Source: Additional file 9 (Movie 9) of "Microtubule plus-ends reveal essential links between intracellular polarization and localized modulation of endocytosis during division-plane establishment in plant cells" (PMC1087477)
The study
The authors use live confocal imaging of cultured tobacco BY-2 cells stably expressing fluorescent microtubule markers to study how microtubules inside the cytoplasm behave during division, and how plant cells set and keep the plane of division.

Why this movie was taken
It belongs to the part on the later stages of division, and is filmed at the onset of the phragmoplast stage (the phragmoplast is the plant microtubule array that builds the new cell plate). No drug treatment is mentioned. The only marker is GFP-AtEB1 (green), which labels the growing plus ends of microtubules, typically seen as short comet-like spots; whole microtubules and membranes are not labelled. Single panel, one cell, 54 frames covering about 3 min of real time (roughly 3.3 s per frame if evenly spaced), played about 60 times faster. No clock or scale bar is printed.

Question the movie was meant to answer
Where are growing microtubule plus ends found in the cell at this stage, and in which directions, if any, do they move?

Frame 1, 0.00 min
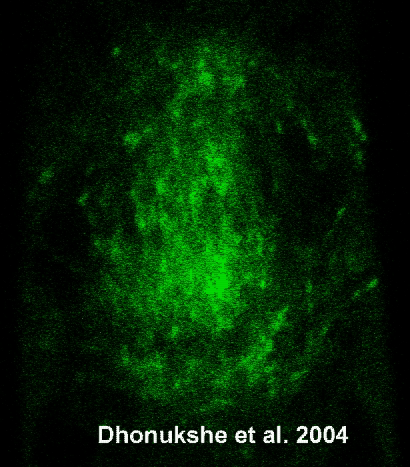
This tobacco BY-2 cell has segregated its chromosomes and is starting to build the wall that will separate its daughters. In plant cells generally, spindle remnants and new microtubules form the phragmoplast: two opposed sets of microtubules, with most plus ends facing the midzone, guide vesicles that fuse into the cell plate. The plate then expands outward to the cortical site marked before mitosis. EB1 binds growing plus ends, so GFP-AtEB1 shows where polymerization is happening but not the full length of the microtubules. The experiment asks whether growth is confined to the phragmoplast or also occurs elsewhere, and which way those ends travel.

Here AtEB1 is concentrated in the cell centre, in a dense, roughly lengthwise-streaked array that is probably the young phragmoplast. No sharp midline is resolved, and some of the haze is likely unbound cytoplasmic EB1. Further clusters lie beyond both ends of this array, probably around the re-forming daughter nuclei, which are themselves unlabelled. Separate short comets lie in the peripheral cytoplasm and near the side cortex, many of them oblique, so microtubules are apparently also growing outside the phragmoplast. The dark areas between are probably vacuole. One frame cannot give their direction of growth.

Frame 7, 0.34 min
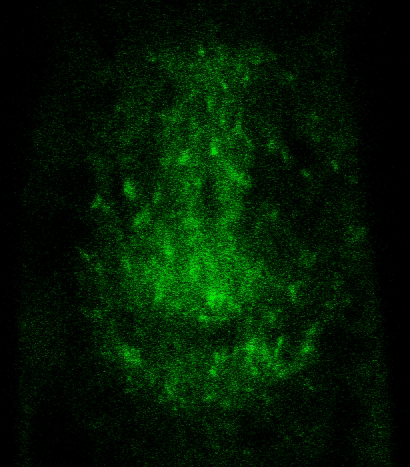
Microtubule growth is turning over quickly throughout the cytoplasm, while the central array, probably the young phragmoplast, stays in place. The AtEB1 pattern is identical until about 0.17 min because the opening frame is held, so all the change falls in the last few frames.

In that time, nearly every comet outside the array is replaced. The oblique comets by one side cortex are gone or much weaker, and new ones appear beside the array and along the curved cytoplasm beyond its lower end. EB1 in general binds only the newly polymerized tip and leaves when growth stops, so this probably reflects ends growing on, stalling or leaving the focal plane, with others starting.

The array keeps its lengthwise streaks but looks dimmer, as does the rest of the cell, so bleaching or a focus change is likelier than loss of phragmoplast growth. No comet can be followed securely between frames, so direction remains open.

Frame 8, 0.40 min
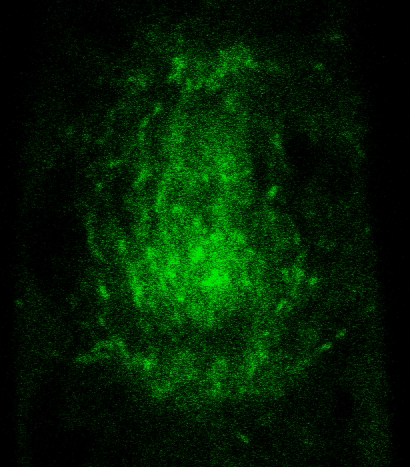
Microtubules are still growing both in the central array and in the cytoplasm around it, now with AtEB1 at ends running along the array's flanks and out toward the side cortex. Slender, mostly lengthwise streaks curve along both flanks, and two short comets lie in line on an oblique path between the lower perinuclear region and the side cortex. They could be ends on one bundle or cytoplasmic strand, but their alignment gives an axis of growth, not its direction.

The array and the cluster beyond its upper end have brightened again, with two dense patches in the array's lower half, so the earlier dimming was probably a focus shift rather than bleaching. Plant microtubules grow at several micrometres per minute (about 4.5 in maize telophase, PMC10360171), which is only a fraction of a micrometre over this interval of about 3 s. Yet nearly every comet outside the array again lies at a new site. Turnover and focal drift could contribute, but ends may also be covering more ground per step than the nominal timing allows.

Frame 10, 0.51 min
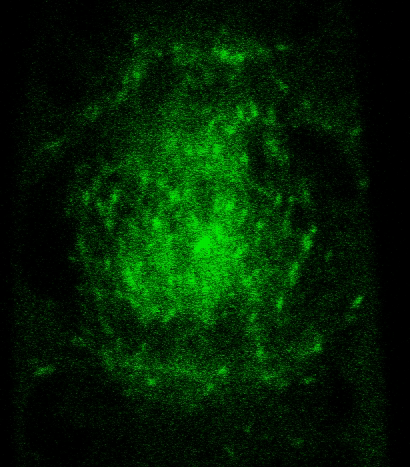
Growing microtubule ends around the young phragmoplast now show a direction: several move outward toward the side cortex. The two aligned AtEB1 comets beyond the array's lower flank keep their order over two successive steps, advancing toward the side cortex and the level of the division plane. A row along the nearby flank shifts the same way, while on the opposite side fainter comets appear to move toward that cortex. These opposed movements argue against drift of the whole cell. The ends are probably growing from the perinuclear region along cytoplasmic strands, which could let microtubules explore the cortex before the cell plate arrives; no cortical contact is resolved.

Each step is roughly a twentieth of the cell's width, fast for polymerization at the nominal timing, so strand movement or a timing error may contribute. Travel on this scale is enough to explain much of the comet replacement between frames. The central array stays dense, and no consistent direction emerges inside it over these few steps.

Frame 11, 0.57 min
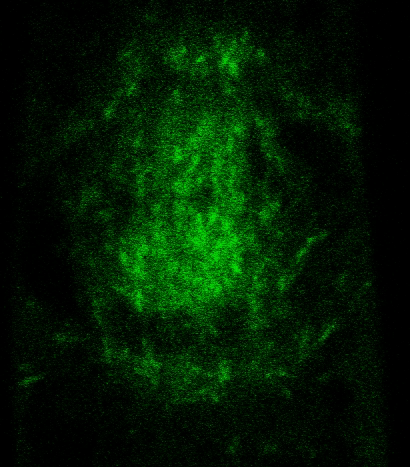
Growing microtubule ends keep travelling outward from around the daughter nuclei, and this now holds on both sides of the cell. Beyond the array's lower flank, the leading AtEB1 comet of the earlier pair has taken another similar step and is now only a faint spot near the cell edge, while its partner can no longer be found. Their microtubules may have stalled or left focus. Behind them, another comet advances on nearly the same oblique path toward the side cortex and the level of the division plane. On the opposite side, comets along the upper strand appear to move outward and toward the division plane, while a lower comet moves outward but away from it. The shared direction is therefore cortex-ward, and only some ends head for the division zone.

Steady steps favour polymerization over erratic strand movement, although the speed still suggests that the nominal interval is too short.

Inside the array, the bright central patch has dispersed among lengthwise streaks. The whole cell is also dimmer, so this was probably a focus or intensity change, perhaps with a passing overlap of ends.

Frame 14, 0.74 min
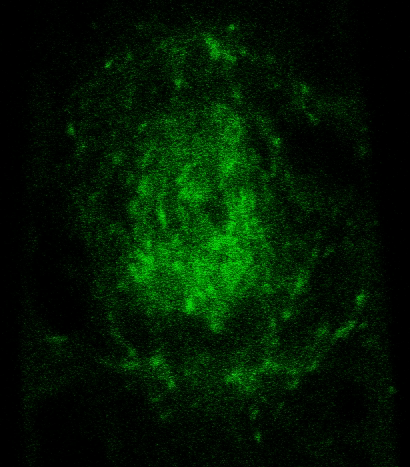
Microtubule growth is now supplied repeatedly along the same route: from around the lower daughter nucleus, AtEB1 comets follow one another toward the side cortex and the level of the division plane. The comet that came behind the first pair takes three more outward steps and nears the cell edge, while a further one advances behind it on nearly the same oblique path. This probably means the microtubules share a bundle or cytoplasmic strand.

On the same side, an end near the upper cortex moves outward and down toward the division plane, so growth approaches that level from both daughter halves. Two other comets heading that way disappear near the edge within a few seconds. Growth may stop at the cortex, but they could also leave focus, and no contact is resolved. Comets near the opposite cortex change too much to pair securely.

The central array remains dense with growing ends. Single streaks there cannot be followed, but the lower-half pattern as a whole shifts toward the array's middle at each step, a first hint of direction. A small dark gap appears near the middle by the end, too brief and ill-defined to call the cell plate.

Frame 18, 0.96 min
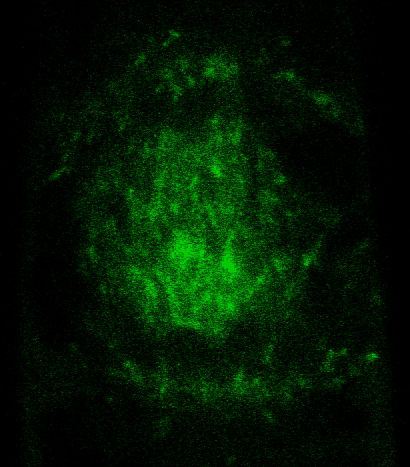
Outward microtubule growth toward the side cortex can now be followed on the side where I previously could not pair comets. An AtEB1 comet in the upper daughter half probably takes three similar steps along that cortex, outward at first and then mostly toward the division plane, ending as an oblique streak near the cell edge. Across the cell, another follows the curved upper strand outward, with a second behind it, and fresh comets again approach the cortex from the lower perinuclear region. Repeated use of these routes probably reflects cytoplasmic strands or bundles guiding new growth; none is seen to arrest in the division zone.

The dark pockets between the array and the EB1 arcs beyond its ends are clearer, and probably hold the daughter nuclei.

The central array stays rich in growing ends, but bright patches in its lower half rearrange at each step, too fast to assign direction over this stretch. The small dark gap is not distinct at the end. It comes and goes, so either ends bridge it at times or the focus varies.

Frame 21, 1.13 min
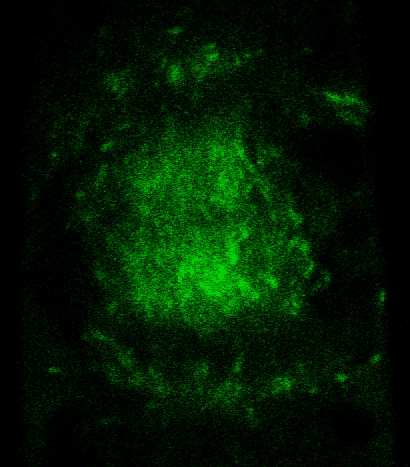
Microtubule ends keep growing outward along the same routes, and one now lies along the side cortex itself. Beyond the lower daughter nucleus, an AtEB1 comet takes another step toward the cortex and division plane. Ahead of it, a short lengthwise comet at the cell edge has probably moved toward that plane from a fainter spot one step earlier. This may mean growth continues along the cortex after reaching it, though contact is unresolved. On the curved upper strand, one end runs outward and others follow it. The oblique comet near the opposite cortex moves outward and fades near the edge, by stalling or leaving focus.

The central array is slightly broader and hazier, by about 5% in width, with a chain of ends along one flank; a focus change could explain this as well as expansion. The dim gap returns near its middle and is deeper than before. It could be the midzone, but no clear plate is visible.

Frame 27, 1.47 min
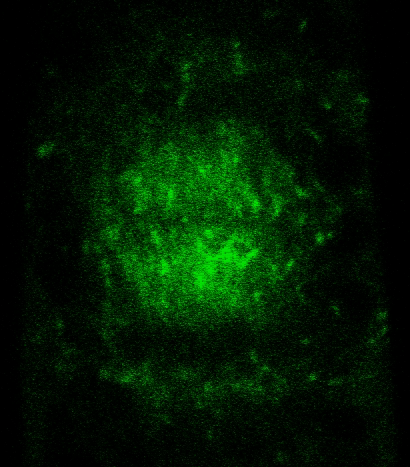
The central array now resolves as two opposed halves whose microtubules grow toward each other, so it is more securely the phragmoplast. Dense AtEB1 streaks lie on either side of a dim gap that holds at every step and widens into a crosswise band, probably the midzone. Single streaks are too crowded to follow, but the pattern in each half shifts toward the midzone at every step, by about a fortieth of the cell's width. Drift cannot move the two halves in opposite directions, and the array shortens far too slowly to account for it. The plus ends therefore mostly face the midzone, where growth probably stops and EB1 is lost near the unlabelled cell plate, which could also exclude cytoplasmic EB1.

Outside, the cortical comet near the lower daughter half advances toward the division plane for two more short steps, then vanishes before reaching it. Others from the lower perinuclear region reach the cell edge and appear to turn along it the same way. This strengthens the case for growth continuing along the cortex. Ends on the upper strand also travel outward and down toward the plane, and one near the opposite cortex does likewise. None is seen to arrest in the division zone.

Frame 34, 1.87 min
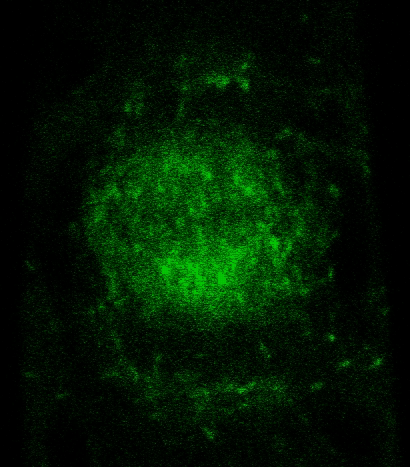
The phragmoplast is broadening while microtubules keep growing around the daughter nuclei. It is about a tenth wider than at 1.47 min, and the midzone still separates the two AtEB1-rich halves, though its depth flickers and it is less distinct at the end. In the lower half, growth still runs toward the midzone at each step; the upper half is too weakly patterned here to tell. The centre has not emptied into a ring, as typically happens when a phragmoplast expands (PMC11074315, Arabidopsis), so this one is still a solid, early array.

A new route appears on the side opposite the well-used lower one: a bright group of ends leaves the lower perinuclear region and probably advances step by step along the nuclear flank toward the division plane. On the other flank, ends from both halves repeatedly appear just beyond the array at midzone level, perhaps converging along strands leading to the division site, though still short of the cortex.

Comets near the lower side cortex thin out, then a fresh oblique series appears, so supply comes in bursts or passes through focus. AtEB1 also gathers into a row beyond the upper nucleus, consistent with growth along its far surface.

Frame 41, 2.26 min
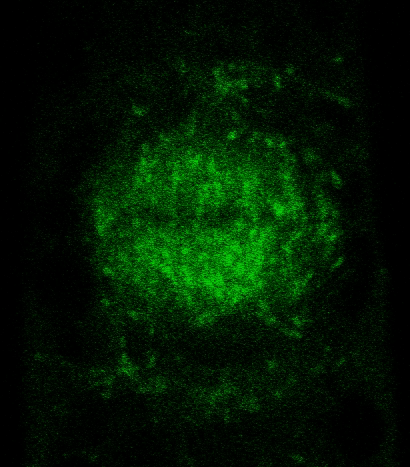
The phragmoplast now stands out as two facing sets of growing microtubules, and it continues to broaden, by about another tenth. The midzone recovers as a crosswise gap that is deepest at the end, so its earlier fading was probably a brief focus change. AtEB1 in the lower half, previously packed into a compact patch, spreads up to the edge of this gap, and the upper half shows lengthwise streaks that mostly stop short of it. The streak pattern shifts toward the gap from both halves, strongly in the lower one, so plus ends grow toward the midzone and probably lose EB1 near the forming plate. The centre stays full, and the array's edges advance toward the cortex, although the gap itself does not clearly lengthen yet.

Outside, a group of ends on the curved upper strand advances outward over the last three steps, dipping toward the division plane. Not all growth heads there: beyond the lower nucleus one end runs steadily away from the plane, toward the far end of the cell. The bright series near the lower cortex thins out again, supporting intermittent supply. Ends line both phragmoplast flanks around midzone level, but none is seen bridging to the cortex.

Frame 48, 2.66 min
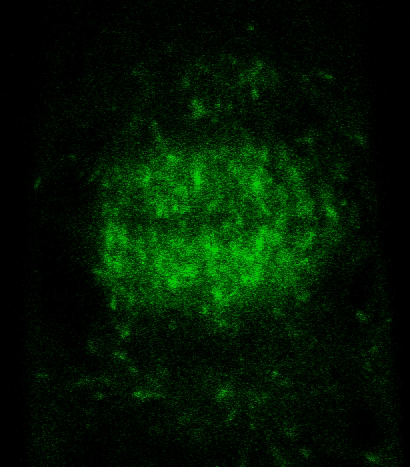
The phragmoplast keeps growing microtubules in both halves while it spreads sideways. Its width rises by roughly an eighth, to more than half of the cell's width, and the midzone gap lengthens with it and stays at every step. This supports a lasting plus-end boundary around a forming plate that is extending. In both halves the AtEB1 pattern shifts toward the gap, so the opposed growth persists. AtEB1 in the lower half gathers into dense patches by about 2.5 min, with short lengthwise streaks reaching the gap, then spreads out again. This is probably a passing crowding of ends or a focus effect. The centre has not emptied, so expansion so far is of a solid array, not a ring.

Outside, one end near the side cortex appears to come down from the upper daughter half, then barely moves for a step just short of midzone level and is gone by 2.60 min. It may have stalled close to the division site, the first hint of this, but one comet with uncertain pairing is weak evidence. Near the opposite cortex an isolated end also lies slightly above that level. Comets from the lower perinuclear region are sparser, whereas a curved row briefly follows the far side of the upper nucleus, so growth there continues.

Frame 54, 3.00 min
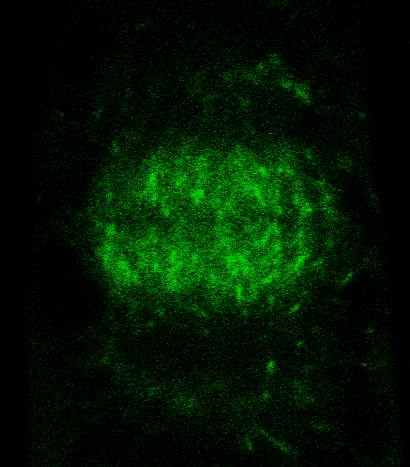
The phragmoplast ends the movie as a broad, solid array with growth toward its midzone from both halves, while microtubules from both daughter halves keep growing toward the division plane outside it. The midzone is sharpest at 2.94 min, then partly bridged by AtEB1, within its usual flicker. Over this last stretch the array neither widens further nor empties at its centre. In both halves the AtEB1 pattern still shifts toward the midzone, with the upper half now at its clearest. A chain of ends briefly lines its upper flank down to midzone level at 2.89 min, while others cluster just beyond the opposite edge.

Near one side cortex, an end in the upper half probably moves toward the plane in short steps and fades just above midzone level, close to where the earlier comet paused. This slightly strengthens the case for arrest near the division site, but loss of focus remains possible. Fresh oblique streaks off the lower flank point toward the same region, and the row around the far side of the upper nucleus shifts outward.

Overall, growth is not confined to the phragmoplast: perinuclear ends repeatedly head cortex-ward, many toward the division plane. Inside the phragmoplast, growth runs toward the midzone from both sides. Capture at the cortex remains unproven.

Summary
This BY-2 cell is starting cytokinesis with two microtubule systems. A central phragmoplast builds the cell plate, as known from other work, while microtubules around the daughter nuclei grow out through the cytoplasm. GFP-AtEB1 reports growing ends in both. At 0.00 min the central array was long and narrow, about a third of the cell's width, with no clear midzone. From about 0.4 to 1.0 min, comets repeatedly left the perinuclear region and moved toward the side cortex, often toward the division plane. By 1.13–1.47 min some appeared to turn along the cell edge. A crosswise midzone gap deepened over the same period and persisted, with flicker, to 3.00 min, separating two EB1-rich halves whose ends grew toward it. The array broadened fairly steadily to more than half of the cell's width by 2.66 min, then levelled off, while shortening by about a quarter; the gap lengthened late. Focus may contribute, especially early. The centre never emptied into a ring, so the phragmoplast was still a solid, early one. No completed plate or confirmed cortical capture was seen.

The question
Largely answered. Location is clear: growing ends fill the phragmoplast, surround both daughter nuclei, and occur in the peripheral cytoplasm and near the side cortex (0.51, 0.96, 1.87 and 3.00 min). Outside the phragmoplast, followed comets mostly move from the perinuclear region toward the cortex, many also toward the division plane. The best single tracks are at 0.40–0.74 min, about a twentieth of the cell's width per step. Averaged over the movie, growth beside the upper nucleus runs outward and toward the plane; beside the lower nucleus the bias toward the plane is weaker, and some ends run away from it (0.57 and about 1.9–2.1 min). Inside the phragmoplast single ends are too crowded to follow, but the pattern in each half shifts toward the midzone, by about a fortieth of the cell's width per step. This is clear in both halves from about 1.2 min, apart from the upper half at 1.47–1.87 min, and only hinted at before. Opposite shifts cannot be drift, and are much faster than the array's shortening. Speeds in micrometres are uncertain, because there is no scale bar and the nominal timing makes growth look fast. Arrest at the division site is only hinted at.

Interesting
1. Comets follow one another along the same routes, in apparent bursts and most often on one side of the lower nucleus (0.74, 1.87 min). Cytoplasmic strands or bundles may guide growth. Repeated use is fairly sure; the side bias could come from the focal plane. Volumetric imaging with microtubule and actin markers, plus actin depolymerization, would test guidance.

2. Some ends seem to turn along the cortex toward the division plane, and two faded just short of midzone level (about 2.6 and 3.0 min). This could mean cortical guidance or local capture. Confidence is low, especially for arrest. Faster imaging with membrane and division-site markers, comparing comet lifetimes inside and outside the site, would test it.

3. The array broadens and shortens as its midzone becomes distinct. Broadening within minutes fits BY-2 cell plates, which grow from about 7 to 12 µm across between 1 and 3 min after they appear (PMC2490694). The shortening contrasts with Arabidopsis, where phragmoplast length stays largely unchanged during later expansion (PMC11074315), so it may belong to the change from spindle remnant to phragmoplast. Confidence is good for the broadening and moderate for the shortening, because focus shifts. Imaging tubulin with a cell-plate dye in three dimensions, with photobleaching of each half, would separate reshaping from focus.

